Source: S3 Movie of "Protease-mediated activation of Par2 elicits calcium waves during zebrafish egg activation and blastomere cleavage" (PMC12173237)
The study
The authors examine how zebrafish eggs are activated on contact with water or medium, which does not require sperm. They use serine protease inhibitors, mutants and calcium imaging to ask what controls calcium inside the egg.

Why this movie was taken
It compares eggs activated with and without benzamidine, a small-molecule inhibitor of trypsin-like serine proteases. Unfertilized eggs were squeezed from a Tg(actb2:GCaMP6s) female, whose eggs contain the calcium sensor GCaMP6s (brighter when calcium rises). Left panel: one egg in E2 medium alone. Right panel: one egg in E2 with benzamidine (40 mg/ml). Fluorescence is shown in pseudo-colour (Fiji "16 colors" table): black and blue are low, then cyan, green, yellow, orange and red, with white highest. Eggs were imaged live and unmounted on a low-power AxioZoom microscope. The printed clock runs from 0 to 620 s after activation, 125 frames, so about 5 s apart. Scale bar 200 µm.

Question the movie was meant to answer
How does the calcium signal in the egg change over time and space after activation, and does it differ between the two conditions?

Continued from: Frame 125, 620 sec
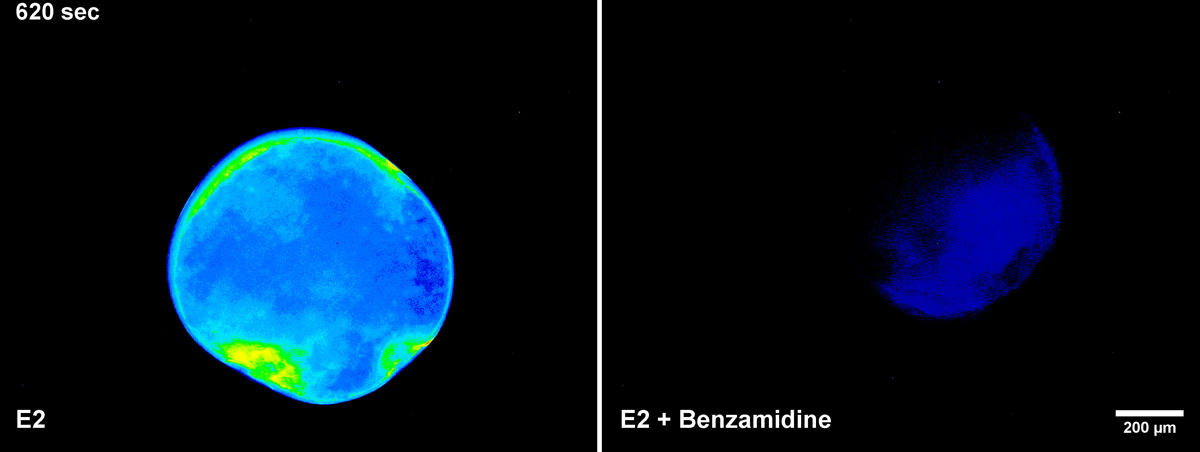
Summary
A fish egg stores calcium in its endoplasmic reticulum. In other work, activation releases it as waves; in zebrafish the cortical one triggers cortical granule release and the central one promotes cytoplasmic reorganisation (PMC8446563). Here, at clock zero, GCaMP6s was already high along one margin of both eggs.

In E2 alone, the rise filled the opposite side by 25 s. The starting side then recovered while the far cortex brightened through 50 s, as expected of a travelling wave. High calcium persisted there and became a broad patch by 115–130 s. An interior focus brightened from about 170 to 265 s, then faded from about 315 s. By 620 s most of the egg was low, but a cortical band and marginal patches remained above it. Pumps probably cleared calcium against waning release.

In benzamidine, the high territory never visibly spread. Both sides dimmed, fastest from about 120 to 240 s, and the signal neared the display floor by 340–380 s, with no later rise beyond a trace near that floor. Granule release, meiosis and a blastodisc were not identifiable.

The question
The movie answers partly. In E2 alone, calcium spreads across the egg (0–50 s), stays high regionally (130 s), and declines unevenly over minutes (340–620 s). With benzamidine, an initially polarised signal does not spread (0–130 s) and falls to near the display floor (340 s onward). The difference between these two eggs is clear, and suggests that benzamidine impairs calcium spread and maintenance, not necessarily its start. The study's companion movies agree: an egg in another serine protease inhibitor, aprotinin, and a severe par2a mutant egg each rise on one side and then fall to the floor by about 215–300 s, while their control eggs climb to a higher, longer-lasting signal.

The cause is less clear. There is one egg per condition, no pre-activation baseline in this movie, and no calibration of calcium. Toxicity, acidification, sensor loss or egg quality could contribute, although the similar course in an untreated mutant makes a purely chemical side effect less likely. Benzamidine alone cannot identify the protease.

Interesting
1. The benzamidine egg starts with a strong one-sided signal and an almost stationary boundary (0–130 s). Initiation may be separable from propagation. Polarised sensor is less likely, because eggs in a companion movie are dim and even before activation, and the aprotinin egg can be seen to rise on one side and stall. Confidence is moderate. Imaging each egg before activation with a calcium-insensitive reference protein, then adding inhibitor at different times, would distinguish these.

2. The E2 egg's interior focus brightens nearly in place while its surroundings dim (170–265 s). It could be a second, local calcium release or pooling cytoplasm. The gain is clear, its cause uncertain. Ratiometric confocal imaging with an endoplasmic reticulum marker, in many eggs, would test this, as would blocking IP3 receptors after the first wave.

3. The E2 egg's far cortical band and marginal patches recover last (440–620 s), and one marginal strip even gains briefly around 440–450 s. They could mark lingering release, slower clearance or thicker cytoplasm, perhaps an early blastodisc. Control eggs in companion movies also keep one broad region high for minutes. Persistence is clear, identity a guess. Longer imaging of oriented eggs with a pole marker and reference protein would tell.

